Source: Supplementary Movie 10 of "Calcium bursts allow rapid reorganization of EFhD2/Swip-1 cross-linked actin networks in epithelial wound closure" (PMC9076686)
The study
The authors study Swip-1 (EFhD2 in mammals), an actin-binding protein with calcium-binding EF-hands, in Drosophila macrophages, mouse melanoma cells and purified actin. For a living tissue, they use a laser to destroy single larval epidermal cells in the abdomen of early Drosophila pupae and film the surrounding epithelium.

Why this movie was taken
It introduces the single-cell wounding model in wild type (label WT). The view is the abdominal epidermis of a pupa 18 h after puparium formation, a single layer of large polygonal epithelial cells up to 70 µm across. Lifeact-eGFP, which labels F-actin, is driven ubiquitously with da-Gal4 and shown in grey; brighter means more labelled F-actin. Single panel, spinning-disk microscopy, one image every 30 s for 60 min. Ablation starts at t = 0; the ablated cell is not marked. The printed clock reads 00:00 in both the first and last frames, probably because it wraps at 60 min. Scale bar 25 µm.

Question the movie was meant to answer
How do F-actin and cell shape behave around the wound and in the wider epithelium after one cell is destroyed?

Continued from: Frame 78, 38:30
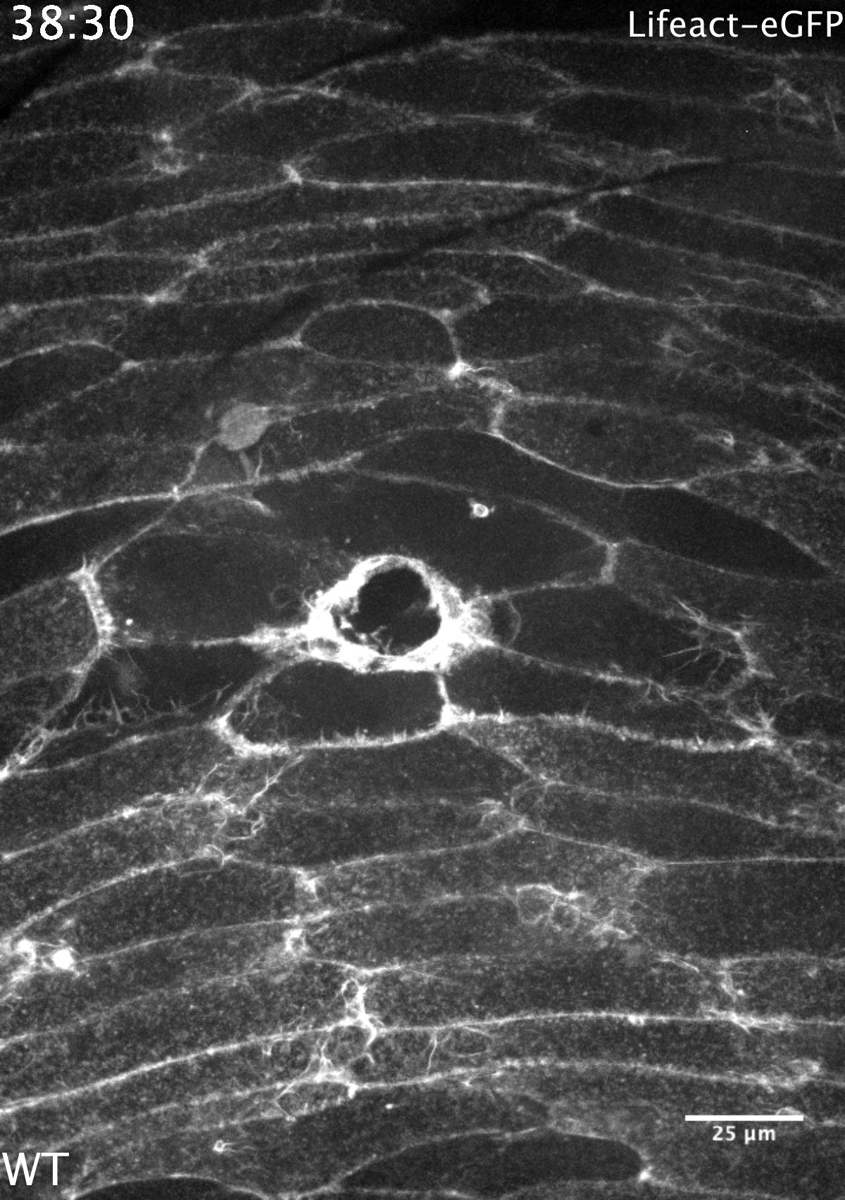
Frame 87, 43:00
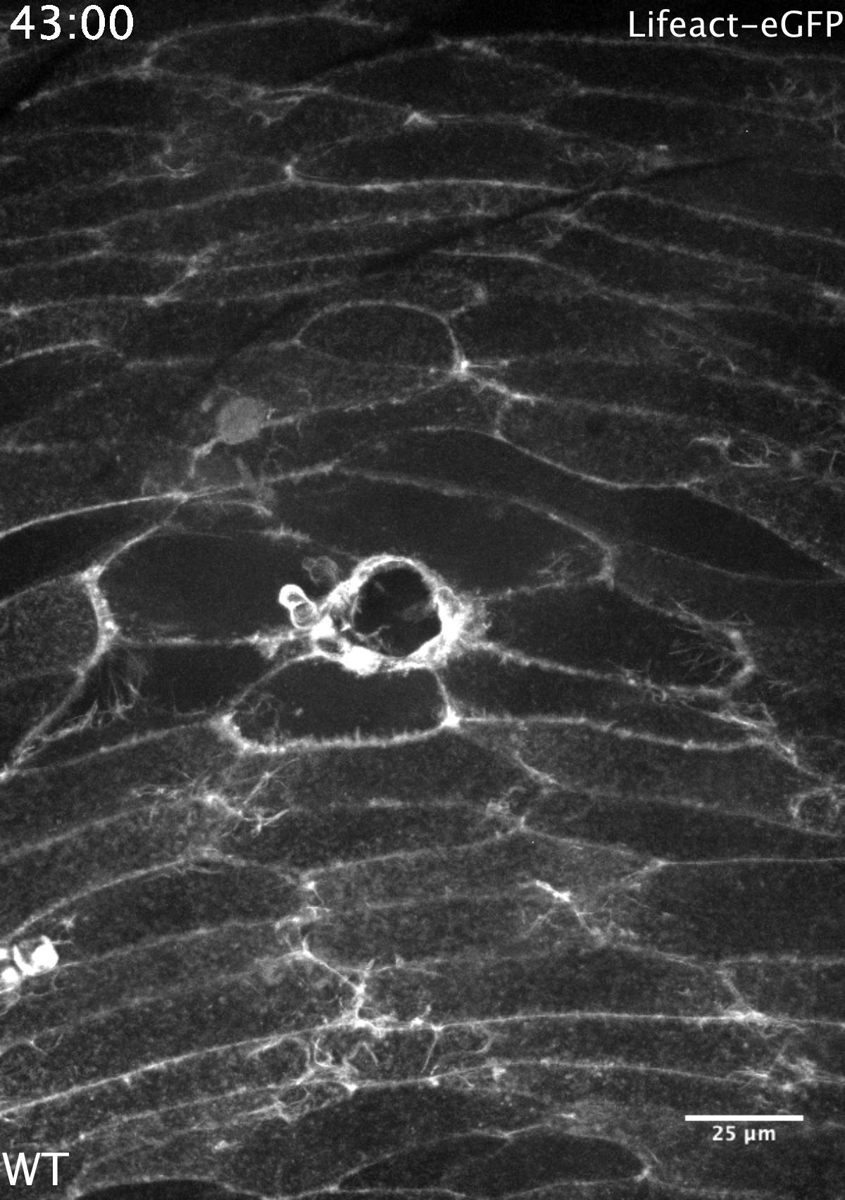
The wound-edge cells resume slow closure from the left while their rim thins and makes large actin-coated compartments. The gap shortens by roughly 2-3 µm as F-actin strands at the lower-left margin close off small pockets; the other margins barely move, so this looks more like local protrusion and bridging than contraction around the whole rim.

Beside the left wedge, rings about 4-6 µm wide become clear by 40:00, change shape and brightness within a minute or so, and form a bright pair by 43:00. They are probably macropinosomes or vacuoles gaining actin coats in turn, perhaps retrieving excess membrane as the edge contracts; rounded blebs could look similar. The upper neighbour's earlier ring condenses to a bright spot by 39:00 and fades by 40:00, leaving only small, flickering remnants, and the arc at the right end sharpens near 41:00 before disappearing. Both support transient coats.

The lower neighbour's rear border thins but keeps its spikes. Lifeact also dims across the sheet, so bleaching or focus may contribute. Far from the wound, a bright rounded body becomes hollow, possibly a macrophage with a vacuole.

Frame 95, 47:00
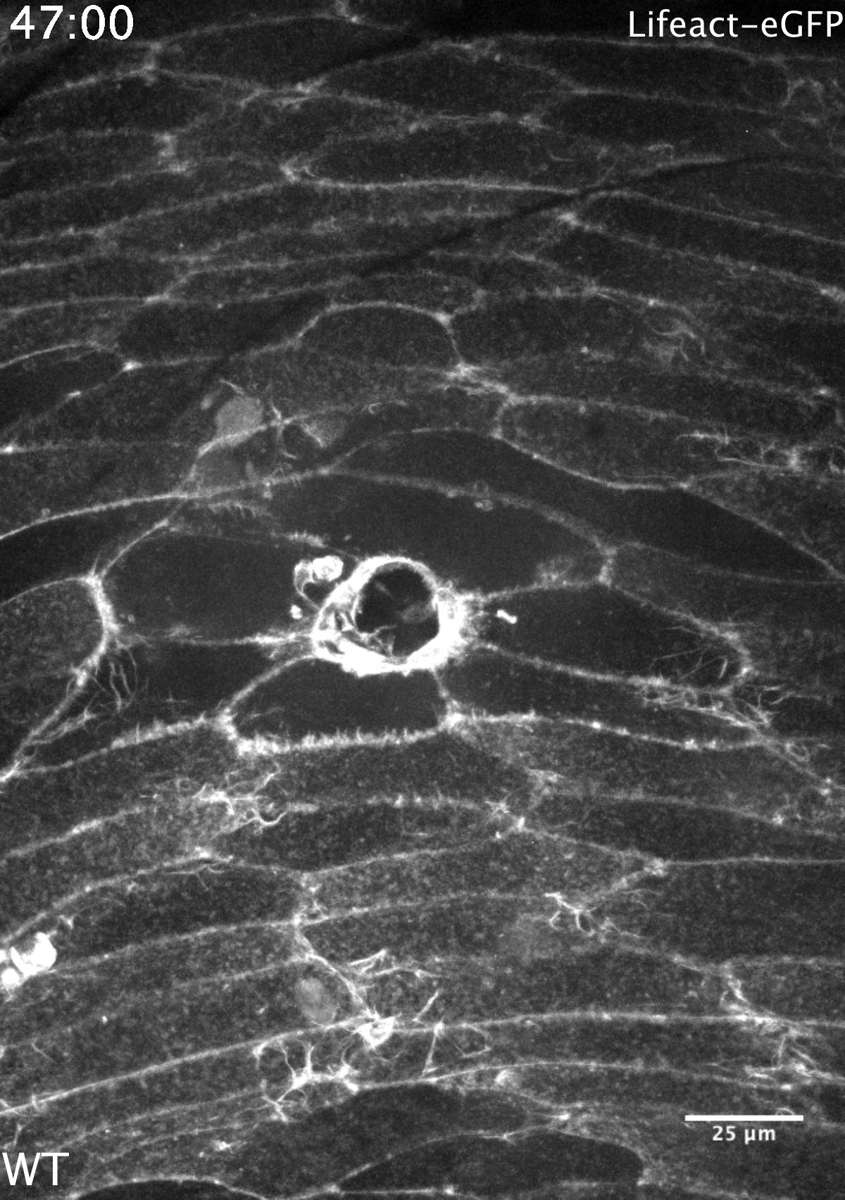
The wound-edge cells are trimming the actin outside their rim while strands subdivide the lower-left part of the gap. The open centre shortens by only 1-2 µm and the outer margin hardly moves, so local bridging still accounts for most of the progress. The left wedge shrinks to a thin, broken streak, leaving a rounder rim, probably by disassembly or inward flow.

Beside the left rim, the bright pair separates: the lower compartment becomes compact by 45:00 and then shrinks, while a fresh ring cluster forms by 47:00. In the right-hand neighbour, an isolated ring appears at 45:30 and becomes a small bright body by 46:00. Its position inside the cell, clear of the rim, favours internal vesicles over blebs, with actin perhaps compressing them.

The lower neighbour's side borders weaken while the spikes on its rear border become more distinct, and beaded spikes appear on part of the next row's border from 44:30. Cortical remodelling may therefore be reaching the second row, although its tension is unknown.

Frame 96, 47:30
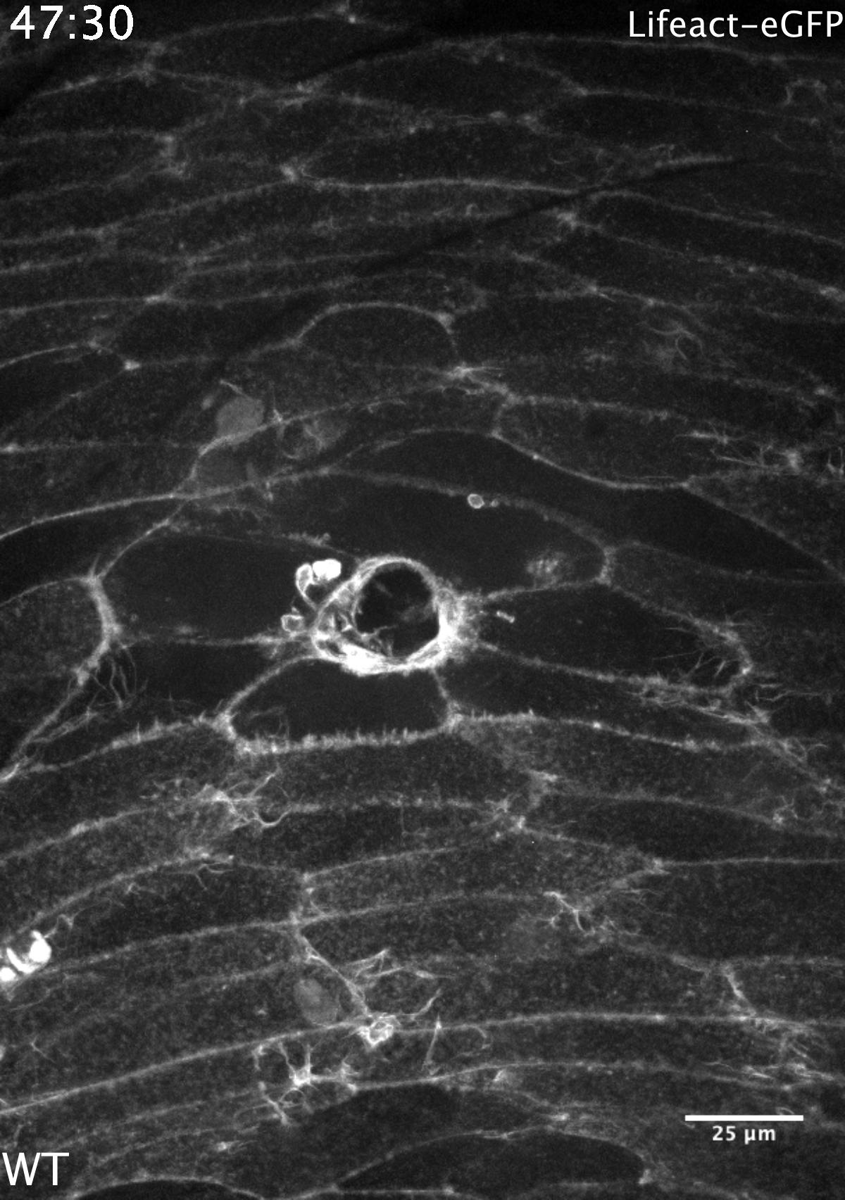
The wound-edge cells hold the gap steady over these 30 seconds while turning over their actin-coated compartments. The open centre, the rim outline and the strands at the lower left all stay in place. Lifeact dims across the whole sheet, so the fainter rim is not evidence of actin loss.

Some compartments gain signal against that dimming, so their change is probably real. Near the upper neighbour's far border, a faint cluster gives way to one sharp ring about 3 µm wide, and a diffuse patch near that cell's right end resolves into a group of puncta. Beside the left rim, a compact spot gives way to an open ring about 4 µm wide. In the right-hand neighbour, the small body thins to a faint rod, as expected if its coat is disassembling. Coats therefore probably come and go independently on each vesicle or vacuole, including ones far from the rim.

The lower neighbour's rear border keeps its spikes, so that remodelled cortex persists.

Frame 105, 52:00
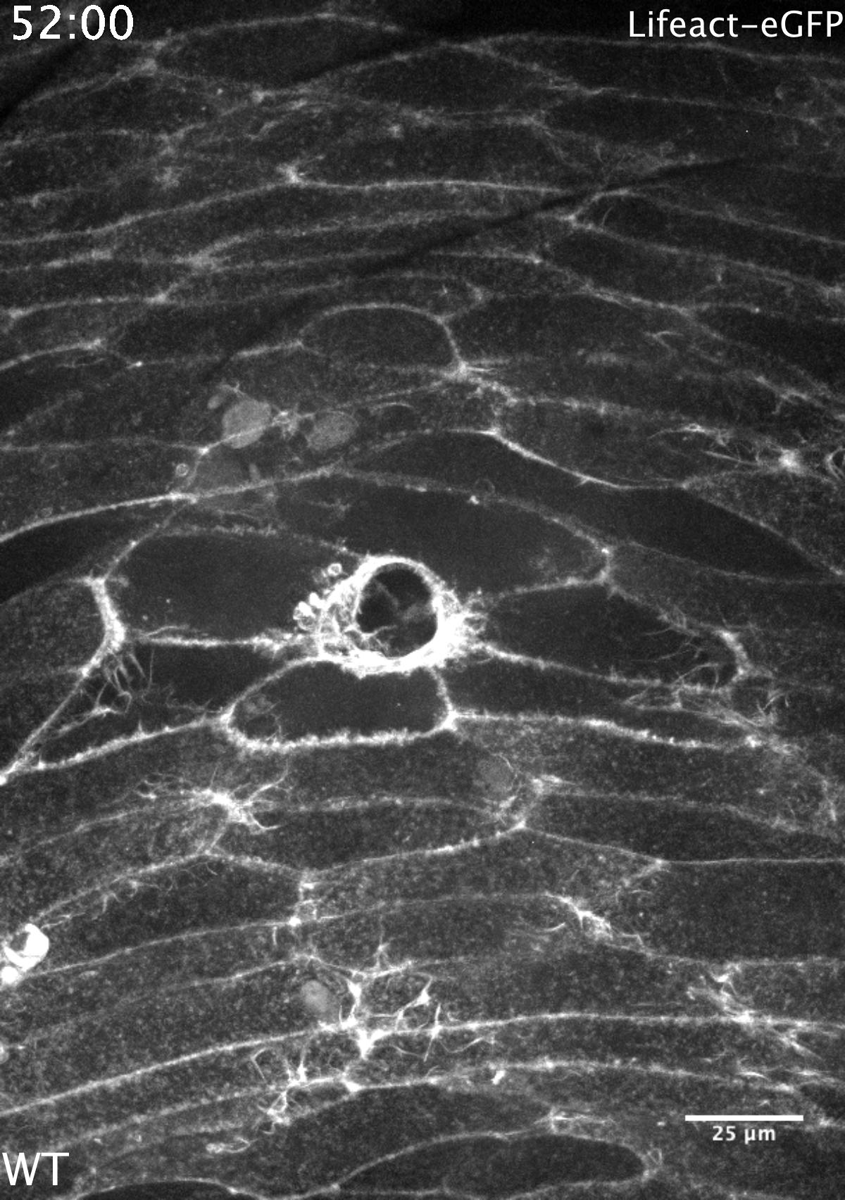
The wound-edge cells keep the gap stalled while breaking down their large actin-coated compartments. The outer part of the margin hardly moves, although the strands at the left divide the opening a little further. Beside the left rim, the open ring of 48:00 gives way to a compact bright body, then to a crowded cluster from 49:30, and finally to a fringe of small rings against the rim. This suggests vacuoles shrinking or fragmenting as their actin coats contract. The upper neighbour's isolated ring compacts at 48:00 and is gone by 49:00, so a coat can last only a minute or two. The wide arc outside the right end of the rim returns at 48:30 and fades again by 52:00, so coating also recurs there.

The lower neighbour's rear border gradually loses its long spikes and becomes a smoother, continuous band. Its spikes shorten even as Lifeact brightens across the sheet, so retraction is plausible; the brightening itself probably reflects focus or illumination.

Two rows below, a branched cluster sharpens into a star on a vertex, with a short cell border running from it. I now think some of these clusters are epithelial protrusions at vertices rather than macrophages.

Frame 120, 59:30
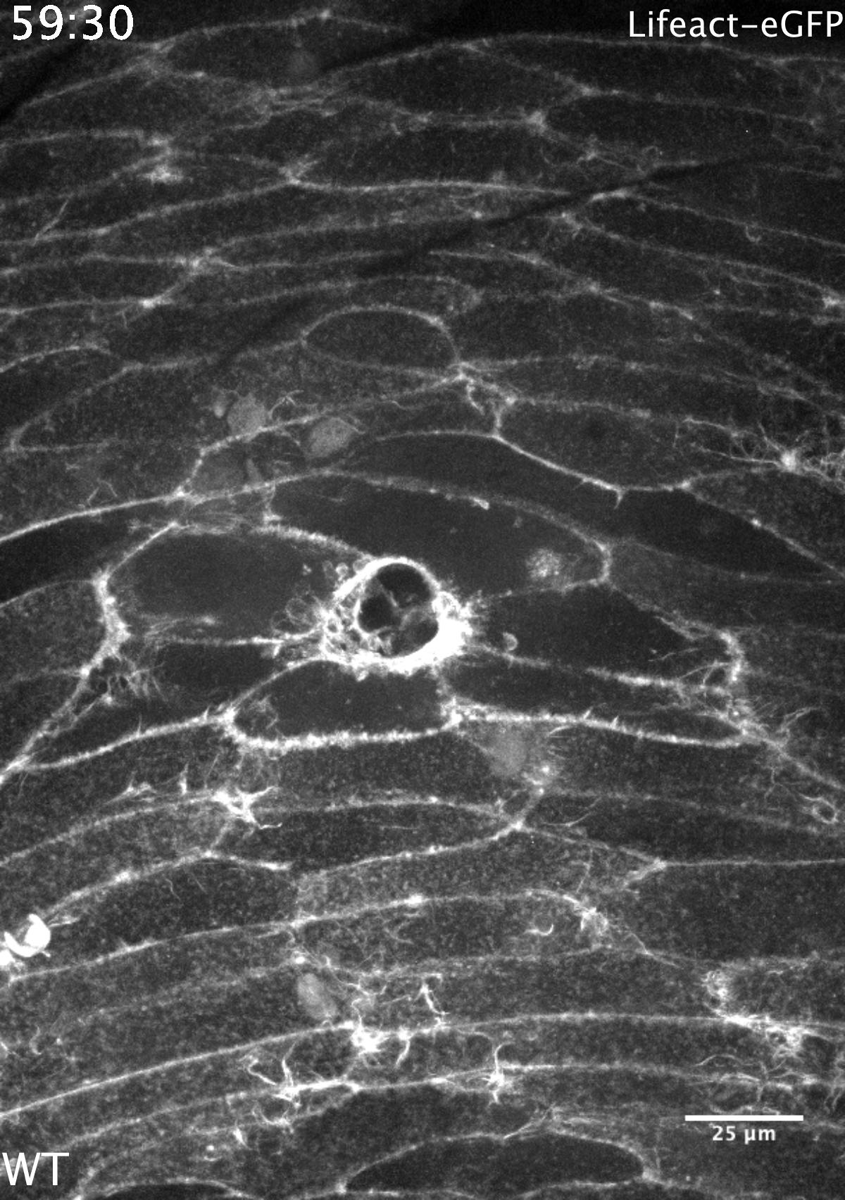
The wound-edge cells end the hour with the gap still open: its inner margin has barely moved since 52:00, although the strands crossing it look more distinct. They are still turning over their actin-coated compartments. Beside the left rim, a faint ring at 53:00 gives way within 30 seconds to large, bright bodies, which fade to small remnants by 59:30. This fits coat assembly then disassembly on vacuoles, though their cargo is unknown. In the upper neighbour, the patch of puncta that resolved at 47:30 sharpens by 54:00 and persists to the end; it outlasts the single coats I described, so it may be a different structure.

Cortical actin shifts between borders. The border between the upper and left neighbours thickens where it meets the rim, while the left neighbour's lower border and the lower neighbour's right side weaken; changing load is one possible cause. In the second-row cell beside the lower neighbour's right vertex, a smooth rounded body about 10 µm wide becomes distinct, either a nucleus or a macrophage beneath the sheet.

Two rows below, a border now links the star to the lower neighbour's left vertex, and spikes rise along the adjoining border. Both support protrusion by epithelial cells, while the overall cell arrangement stays intact.

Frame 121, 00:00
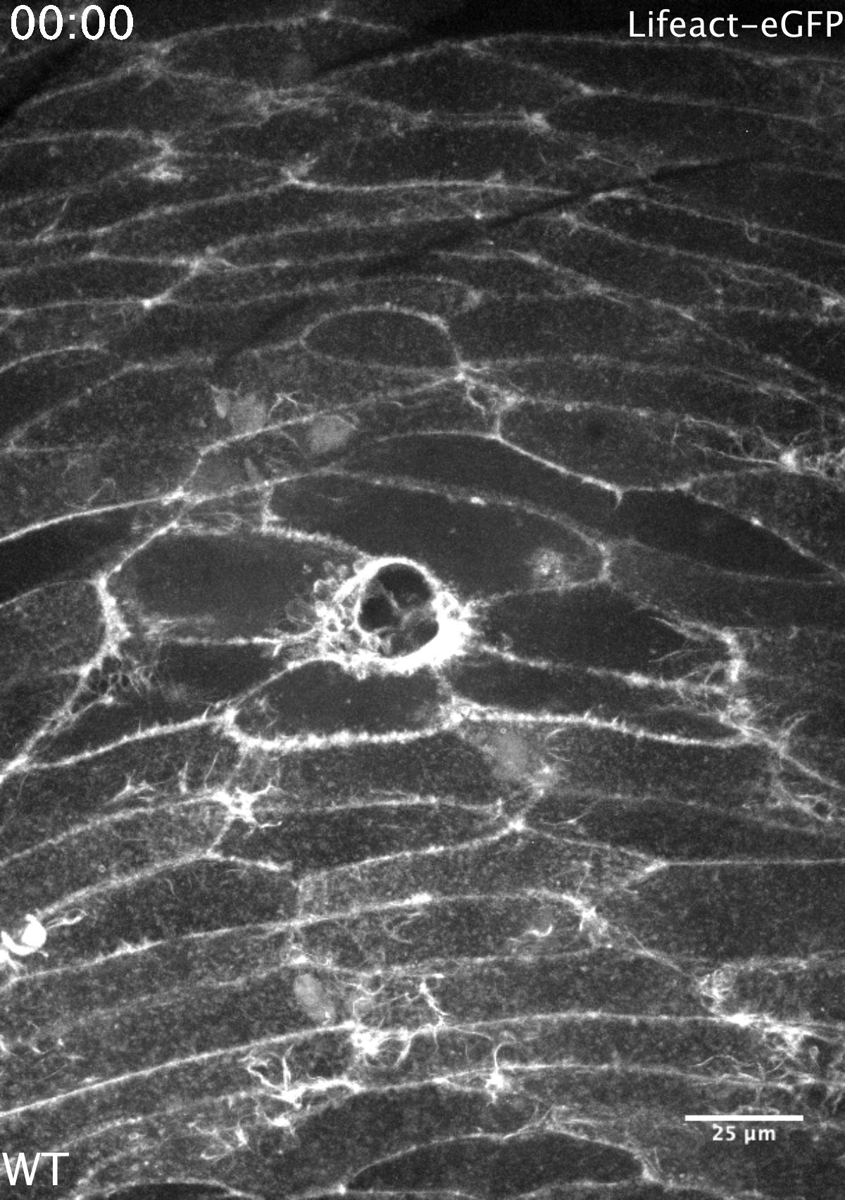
The wound-edge cells finish the hour, with the clock wrapping to zero at 60 min, still holding the gap open. Its margin and the strands crossing it do not move in these 30 seconds. Actin-coated compartments keep turning over: the left rim carries a crowded fringe of small rings, and the small ring in the right-hand neighbour is no longer evident, while the upper neighbour's cluster stays.

The lower neighbour's thick rear border, the star at the second-row vertex and the spikes beside it all persist, so these are stable cortical structures on this timescale. Their crisper look is shared by distant borders, which points to focus, not new assembly.

Over the hour, the neighbours built protrusions within minutes, then a continuous actin band, and narrowed the gap mainly from its ends before stalling. Actin remodelling reached the second row, yet the wider sheet kept its cell arrangement. Whether myosin tension drives the band, or excess membrane the vesicles, remains untested here.

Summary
The abdominal epidermis is a barrier of non-dividing larval cells, so surviving neighbours must seal a hole by reshaping. At 00:00 F-actin marks thin cortical belts. By 01:30 one cell has ruptured, its margins have recoiled outward by up to about 3 µm, and its neighbours are assembling actin against it, with calcium entry a likely but unimaged trigger; in the study's separate calcium movie, calcium rises around such a wound within about 2 s. Spikes become ribbed, lamellipodium-like sheets by 03:30-05:30, while a diffuse F-actin pulse fills first-row cells (02:30) and then the second row (04:30). By 11:00 a continuous actin band joins the wound-edge cells, and protrusions persist or regrow alongside it. The same sequence of lamellipodia, then coexisting contractile bundles, is reported for this tissue (PMC11519390).

Closure is strongly directional: the gap shortens from about 50 µm at 11:00 to 30 µm at 25:30 and 21-23 µm at 37:00, mainly from its ends, and becomes round; the lower margin adds about 5 µm, mostly before 18:00. The band meanwhile broadens into a streaked network, so contraction and protrusion cannot be separated. Closure then slows to a near stall, helped only by strands bridging the opening, while actin-coated compartments turn over near the rim. At 60 min the gap is still open, at roughly a quarter of the killed cell's area, and the surrounding sheet keeps its cell arrangement.

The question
The movie answers this partly. Around the wound, neighbours first recoil and protrude (01:30-05:30), then assemble a continuous actin band (11:00) that broadens (25:30-31:30) as the gap shortens and rounds. Their inner ends extend into the space while their outer borders move little, so cell-shape change is mostly local. In the wider epithelium, a cortical F-actin pulse reaches the second row within 5 min, F-actin builds up transiently on selected borders near the wound (11:00), and a thick, spiked border behind the lower neighbour persists from about 28:30 to the end, while borders far away change much less. Distant remodelling cannot be assigned to wounding without an unwounded control. Myosin and calcium are not shown, recoil is the only sign of tension, focus and brightness vary, and complete closure lies beyond the movie.

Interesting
First, actin-coated rings appear in wound-edge cells from about 21:30, becoming larger and more frequent beside the rim after 38:00, some well inside the cell. They could be macropinosomes or vacuoles retrieving excess membrane. Their presence and turnover are clear, but their identity is only moderately likely. Fluid-phase dextran, membrane and Rab markers could test this.

Second, after the early pulse, the interiors of most wound-edge cells fall 10-30% below their starting level relative to far rows, by 05:30-14:30, while their rim brightens. The upper-left and lower neighbours recover by the end; the right-hand one does not. Actin may be drawn from the medial cortex or a soluble pool to the rim; reporter leakage or a depth change could also contribute. I am fairly sure of the dimming, not its cause. A cytosolic fluorescent reference, z-stacks and photoactivatable actin would help.

Third, by 37:00-43:00 several outer borders of the first-row cells are thick and bristled, suggesting a partial second actin perimeter. It could bear load or form basal protrusions from second-row cells. Confidence is moderate: the gain behind the lower neighbour is selective, but distant borders also become bristled, and in the study's mutant movie many borders are bristled before wounding. Unwounded controls, mosaic labelling and laser cuts could distinguish these.

